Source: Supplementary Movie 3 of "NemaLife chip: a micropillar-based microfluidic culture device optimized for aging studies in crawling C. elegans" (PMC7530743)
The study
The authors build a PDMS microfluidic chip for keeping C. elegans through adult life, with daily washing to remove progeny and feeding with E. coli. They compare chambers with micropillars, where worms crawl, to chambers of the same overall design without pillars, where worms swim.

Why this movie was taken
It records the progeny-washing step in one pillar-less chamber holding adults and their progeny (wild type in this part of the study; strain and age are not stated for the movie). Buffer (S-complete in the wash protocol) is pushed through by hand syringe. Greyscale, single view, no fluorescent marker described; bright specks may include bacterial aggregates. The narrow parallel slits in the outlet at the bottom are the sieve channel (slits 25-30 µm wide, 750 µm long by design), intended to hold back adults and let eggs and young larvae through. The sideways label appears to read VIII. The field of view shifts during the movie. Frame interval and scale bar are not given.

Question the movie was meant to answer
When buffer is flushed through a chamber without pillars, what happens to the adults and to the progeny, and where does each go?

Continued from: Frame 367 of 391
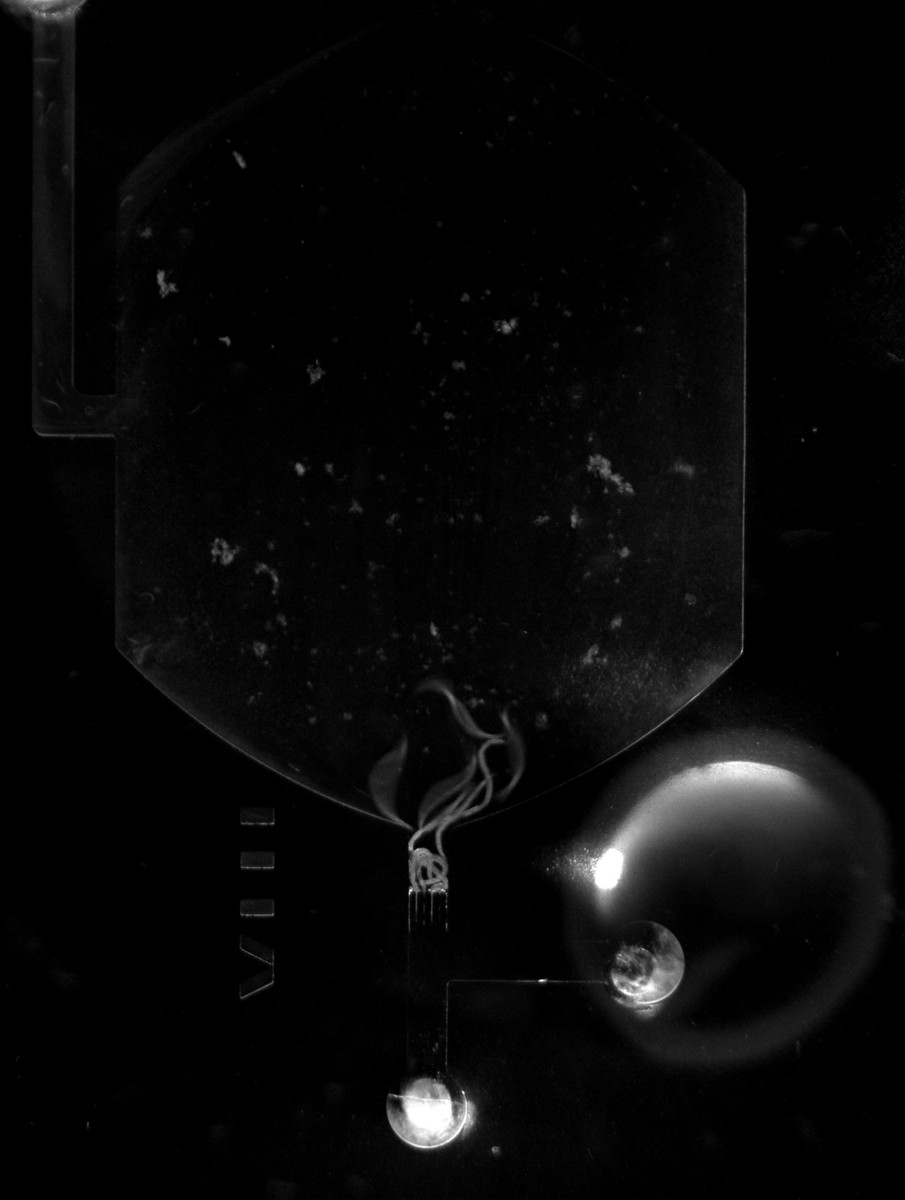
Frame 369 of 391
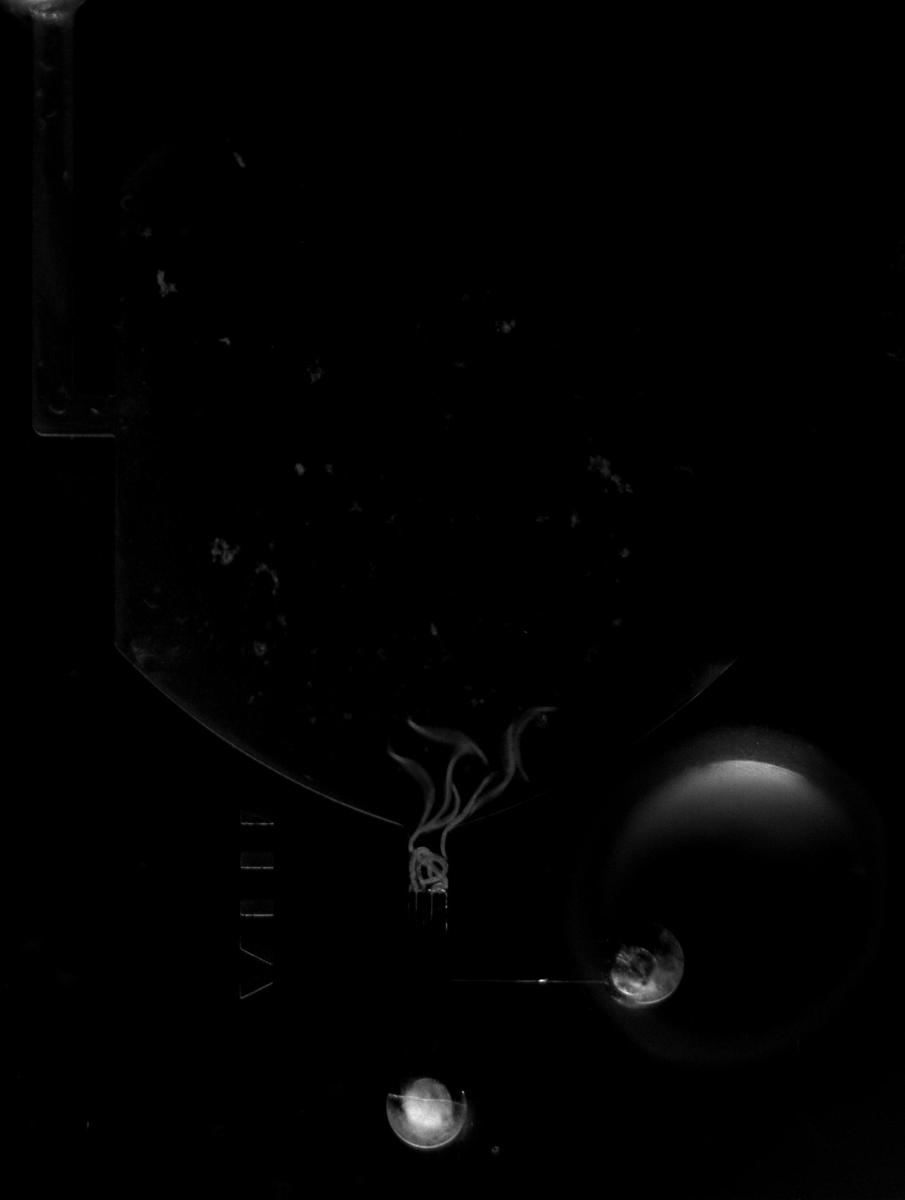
The adults keep swimming in place, their free ends beating while their deeper bodies stay held at the sieve. The left-hand end smears sideways before settling into a narrow wave, the tall central arch lowers and bends left, and the right-hand loop opens and reaches outward. Movement is greatest at the free ends and almost absent in the rounded knot, as expected of bodies bending actively from a fixed point. The knot neither tightens nor loosens, so residual drag is probably small and entanglement or light lodging now holds it. No adult is seen in the lit part of the slits.

The effluent pool keeps its outline, supporting a near-stop in outflow. The chamber darkens from the outlet side, probably in the shadow of a hand or wipe, so the vanished haze is not clearance. Small curved larvae stand out in the side channel and at its bend; the channel was refilled by the return flow from its port, so these include progeny that were displaced rather than removed.

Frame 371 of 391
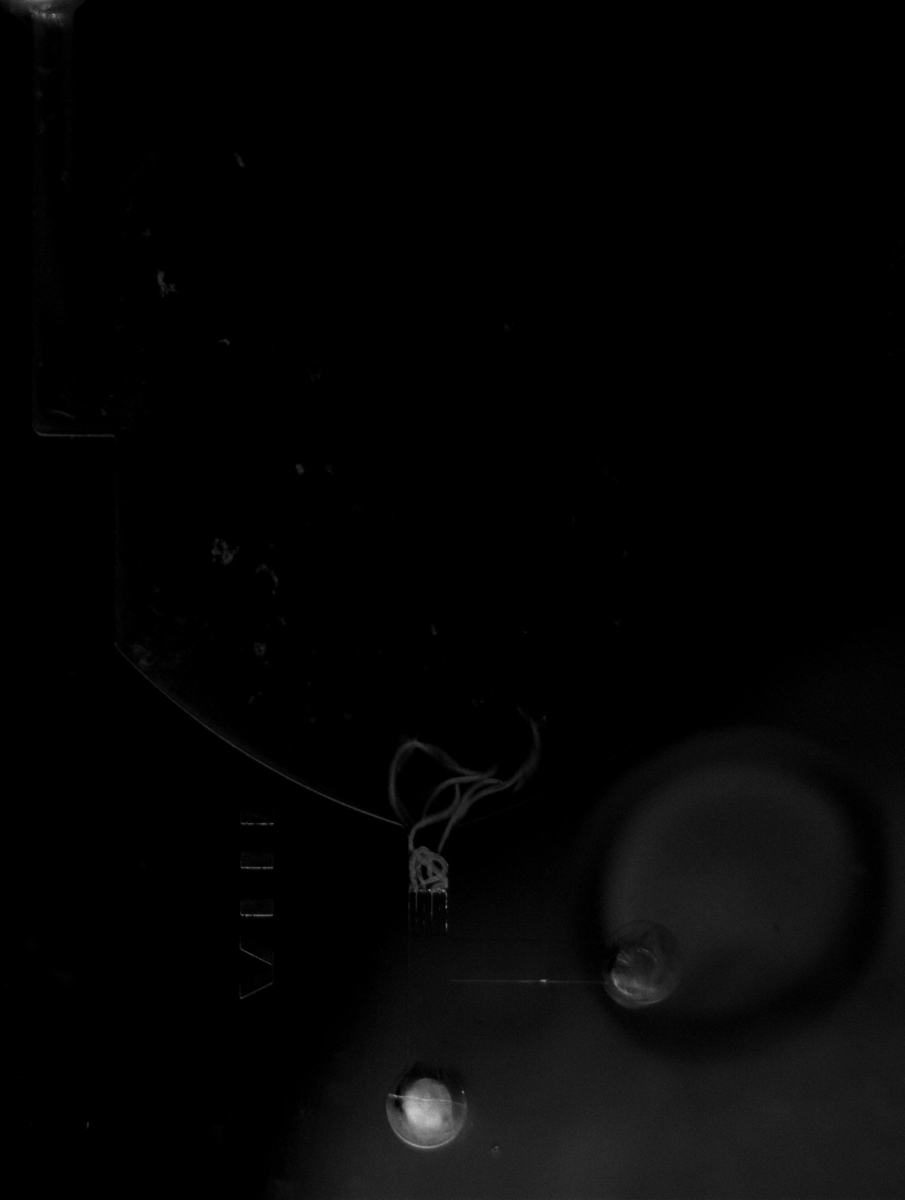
The adults keep bending against a fixed anchor in nearly still fluid. On the left, two free stretches that pointed apart come together and round into a broad arch, while the right-hand end goes from an S-bend through a straighter reach to an upward C. Neighbouring bodies change curvature in different ways, which again favours muscle activity over a shared current. The knot below hardly changes, so swimming still does not release the deepest bodies. The slits are now better lit, and no adult is visible in them, so size exclusion still appears to hold after two flushes.

The effluent pool keeps its rounded outline as a dull, unfocused sheet moves in from the outlet side, so the shadow I noted was probably an approaching wipe. It has not visibly absorbed the drop, and the knot shows no sign of renewed suction.

Small curved marks persist at the side-channel bend, and one looks flatter than before; it may be a live larva bending, but the dim light leaves this uncertain.

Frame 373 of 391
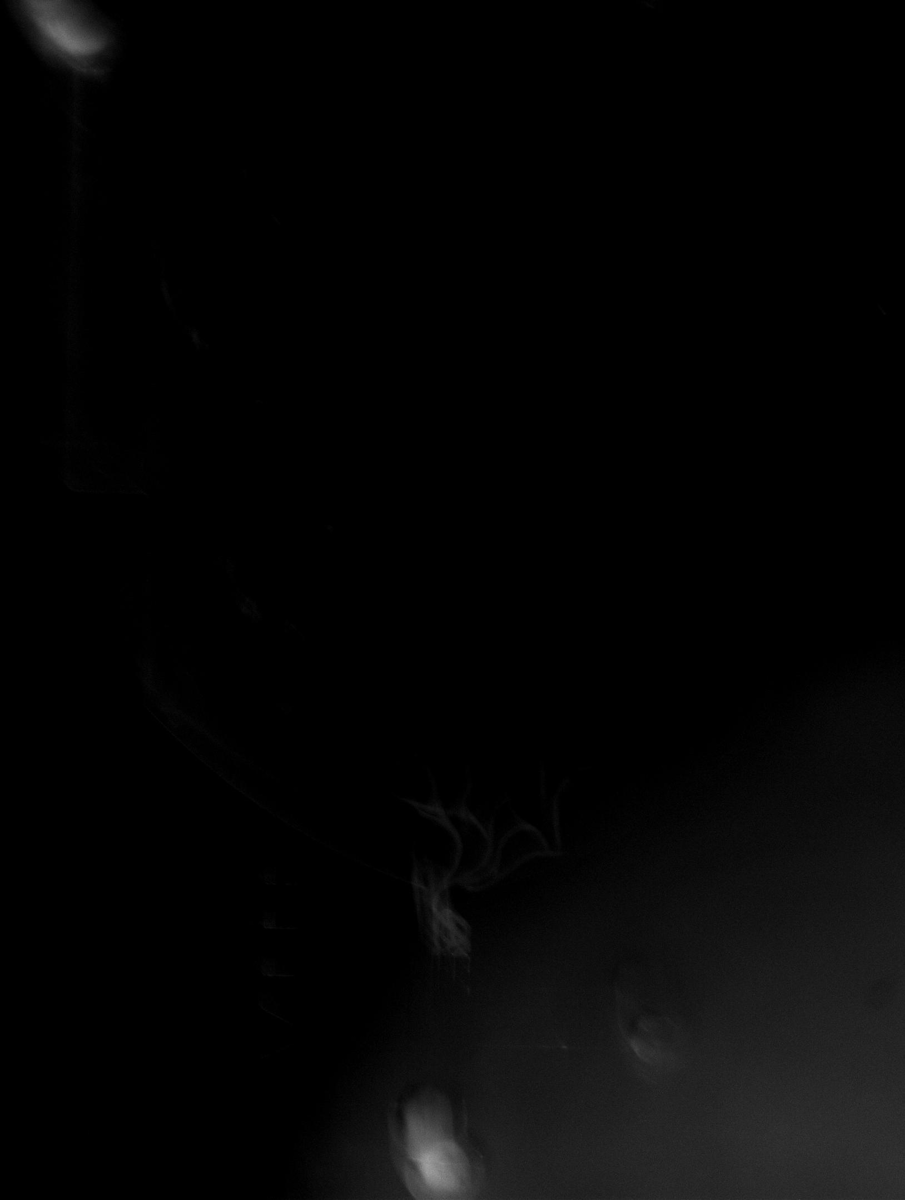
The adults keep bending from their anchor at the sieve while the effluent outside is removed, which should keep the bacteria and any larvae it carries from flowing back in. In the first step the broad left arch narrows and the right-hand end stands more upright with a sharper bend, yet the knot keeps its shape as the wipe breaks the rounded outline of the drop. If absorption draws fluid through the slits, the suction is probably too weak to repack the adults, so entanglement or light lodging still best explains the hold.

The drop around the side port is then gone, and the whole chip shifts and smears, probably nudged during wiping. The repeated free ends and stretched knot are therefore motion copies, not extra worms or bodies pulling loose. The adults stay grouped at the neck, with none recognisable beyond it. The small side-channel marks persist until the blur hides them, so their loss does not show that larvae left.

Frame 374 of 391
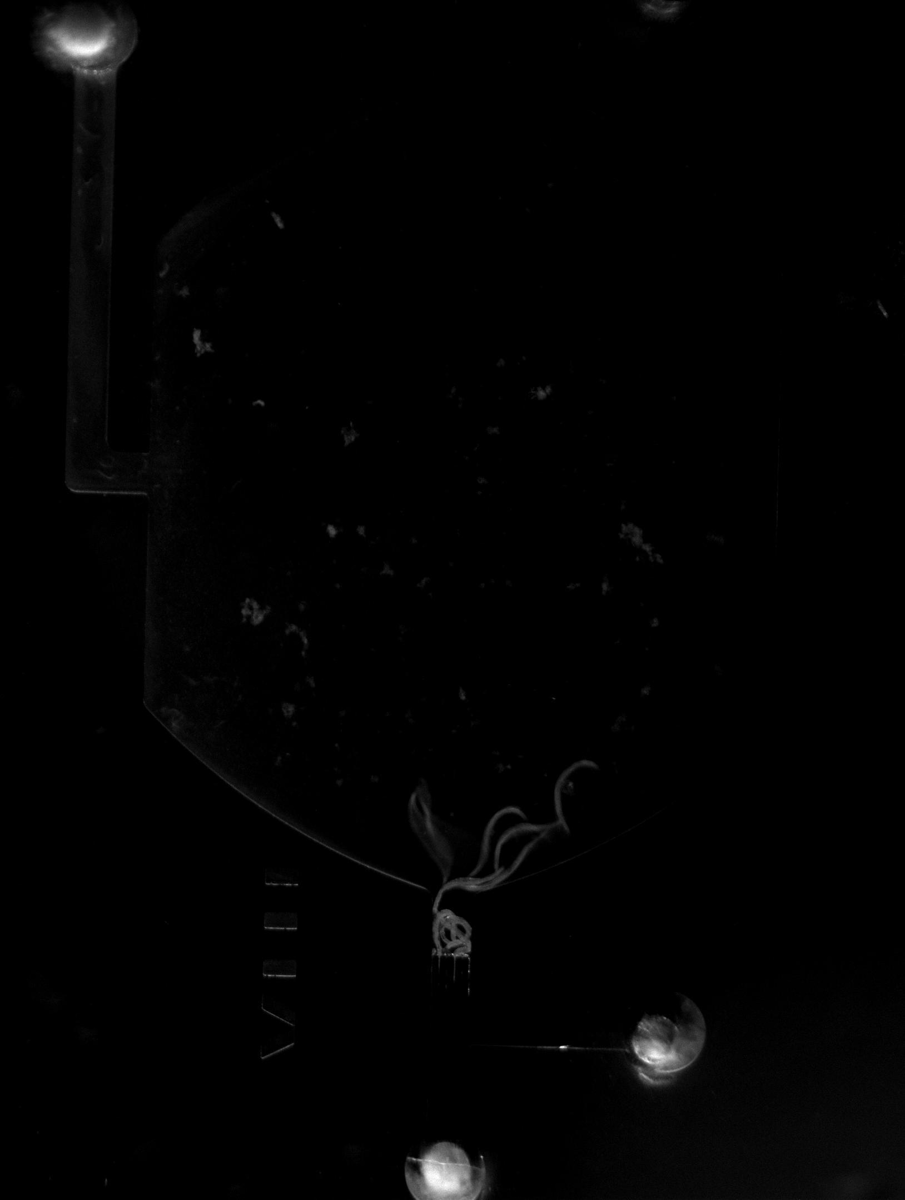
The adults come through the wiping still active and still held at the sieve. With the chip steady again, one free end on the left is smeared into a fan while the neighbouring bodies, knot and food clumps are sharp. That worm was therefore sweeping during the exposure, and neither chip motion nor a shared current explains a blur confined to it. The right-hand free ends hold smooth arches and an upward C, consistent with bending out of step. The deepest bodies are again a compact, rounded knot at the slit entrances, confirming that its stretched look was motion blur. It was neither repacked nor released, so entanglement or light lodging remains likely, and no adult is visible in the lit part of the slits.

Outside, the side port stands alone, so the effluent drop has been removed. Larvae reappear at the side-channel bend and farther up the channel, one lies at the upper left shoulder of the chamber, and fainter curved bodies remain in the lower left corner. Both flushes pushed such progeny aside instead of through the sieve, leaving them ready to re-enter.

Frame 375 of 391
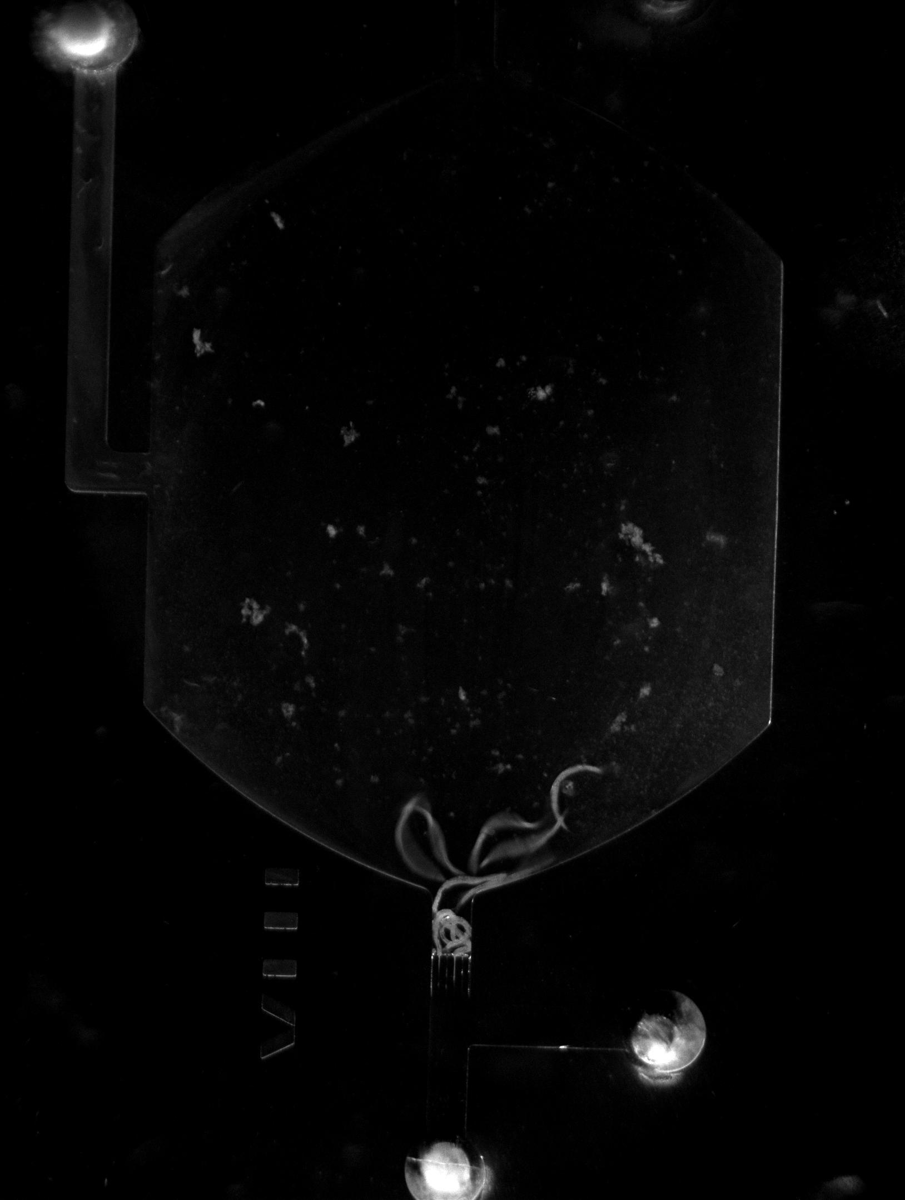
The adults are beating strongly in nearly still fluid while the deepest of them stay held at the sieve. Free bodies on the left, and now some beside them on the right, smear into sheets with sharper edges, whereas the knot, the food clumps and the outermost upward C stay crisp. Bodies swinging back and forth, slowing at each reversal, would leave this pattern; chip motion would blur everything. One stretch along the right wall now dips into the neck, but the knot keeps its looped shape, so this activity neither frees nor tightens it. The slits are lit again and contain no recognisable adult.

As the shadow lifts, granular haze reappears in the lower right chamber although the effluent pool is gone. This makes light scattered from the pool a poorer explanation, and leftover bacteria in a slow-flow corner a better one. Larvae at the side-channel bend straighten between these two frames while staying in place, so they are alive and bending under their own power.

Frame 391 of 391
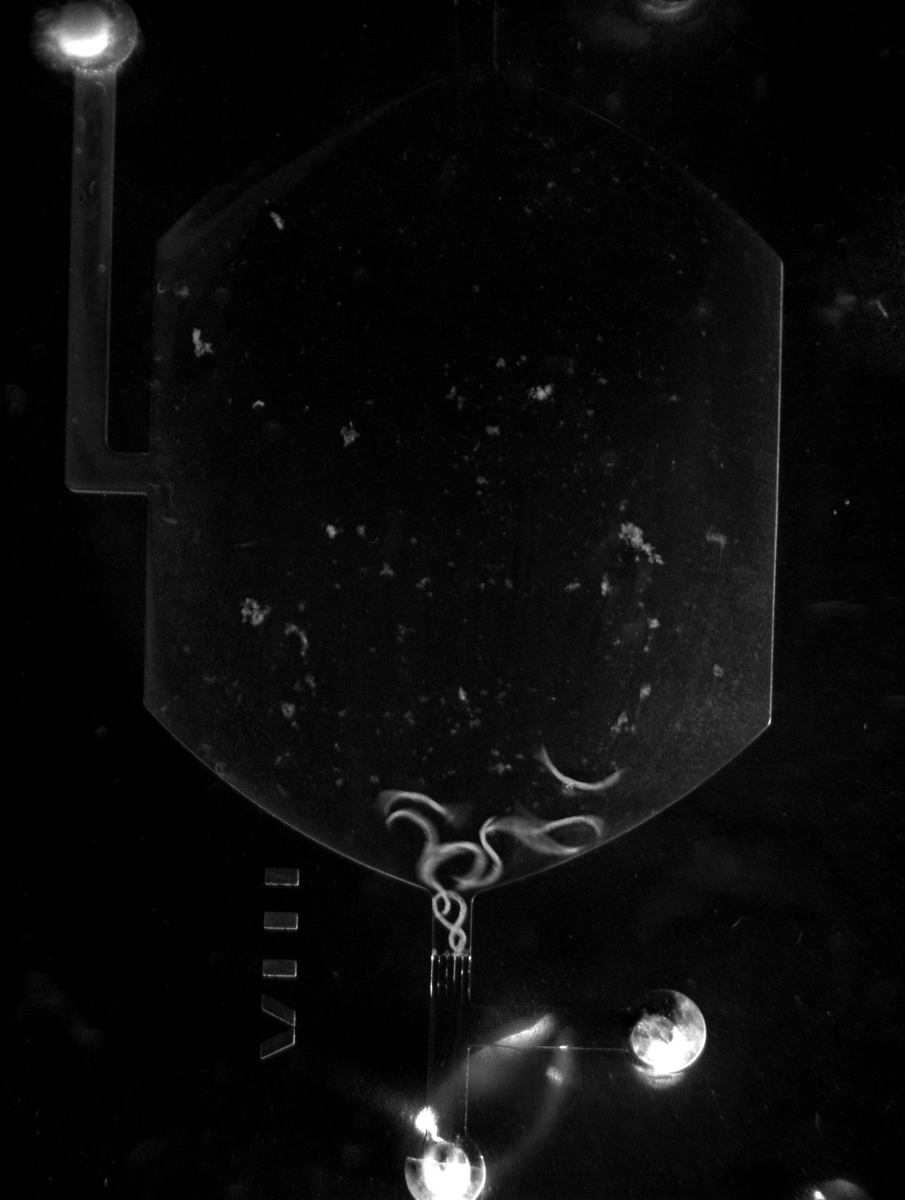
The adults are finally working loose from the sieve, so my earlier readings that swimming does not release the deepest bodies held only for those short intervals. The knot stays compact at first while free ends beat on both sides, then opens from its upper edge as length is drawn into the chamber, leaving two intertwined strands at the slit entrances. One adult now lies as a separate C near the right wall. Food clumps hold still, and a small drop, probably effluent, wells at the lower port before the knot has opened far; any current is therefore weak and probably runs toward the outlet, against the withdrawal. Active bending that loosens an entanglement is the best explanation. The drop later becomes an elongated outline reaching toward the side port, probably effluent spreading over a damp surface, although an object placed there is possible.

At the side-channel mouth, larvae pass from the bend into the chamber, changing shape as they go, so living progeny have re-entered it.

Overall, flushing swept the adults to the sieve, where they were repeatedly compressed but kept moving and were never seen to pass. Most progeny probably left, but pressure behind the sieve pushed some up the side channel or under the wall, and each release brought part of them back.

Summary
Without pillars to push against, adult *C. elegans* could not hold position against the wash, and the sieve kept them back while most smaller progeny vanished from the main stream. At frame 1, about ten adults shared cloudy bacterial fluid with many larvae. By frame 50, flow had swept about five adults into the outlet neck and most larvae had gone from the chamber; by frame 96, essentially all adults were packed at the slits. Drag folded their inner bodies into arches while their free ends kept thrashing. Meanwhile pressure drove side-channel fluid and larvae toward that channel's own port and spread fluid outside the left wall. When pressure fell near frame 181, the arches opened, the side-channel flow reversed, and larvae re-entered the chamber (about frames 194-240). Several adults swam free before a second flush began near frame 260; all were recaptured by frame 327. After its release near frame 347, larvae returned again, while a knot of adults stayed at the slits until it began to open near frame 381. The frame interval is not given, so durations are unknown.

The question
Largely answered for adults: flow carried them to the neck, where the sieve held them folded and tangled but moving (frames 50-196, again 278-346). None was seen beyond the slits, although overlapping bodies prevent a final count. Effluent spread ever more slowly in both flushes while the walls stayed strained, so the adults probably plugged their own outlet in part; varying hand pressure could contribute. In the companion movie with pillars, adults stay spread over the chamber while larvae disappear, with only a few adults at the edges.

Progeny had more than one fate. A larva bent beyond the sieve before the flush (frames 1-19), so living larvae can be present past the slits, but no crossing was seen and eggs were not resolved. Most larvae left the chamber by frame 50, probably through the sieve. Others were pushed up the side channel (frames 26-85, again 260-300), into the lower left corner, or into a gap outside the left wall, and some came back when pressure fell. Removal was incomplete.

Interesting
First, the adults stayed knotted after drag fell (frames 350-380), and two strands were still intertwined at frame 391. Active bending may maintain entanglement, or tips may be lodged. I am moderately sure that flow alone did not hold them. Comparing paralysed with moving worms, and one worm with many, would separate these.

Second, the adults kept bending vigorously after two compressions. Their muscles clearly still worked, but hidden injury or stress is possible, and could bias ageing data. Bend rate, a heat-shock reporter and survival could be compared in washed and unwashed siblings.

Third, the wash partly undid itself. Each flush drove side-channel larvae away from the chamber, and each release drew some back within a few frames of the attached food clumps recoiling. I am confident of the reversal, and less sure what stored the pressure: lifted PDMS, trapped air, or fluid standing in the port. Recording pressure while tracking flow beads, with the side port sealed or open, would decide, and would show whether rinsing that channel stops the chamber being reseeded.

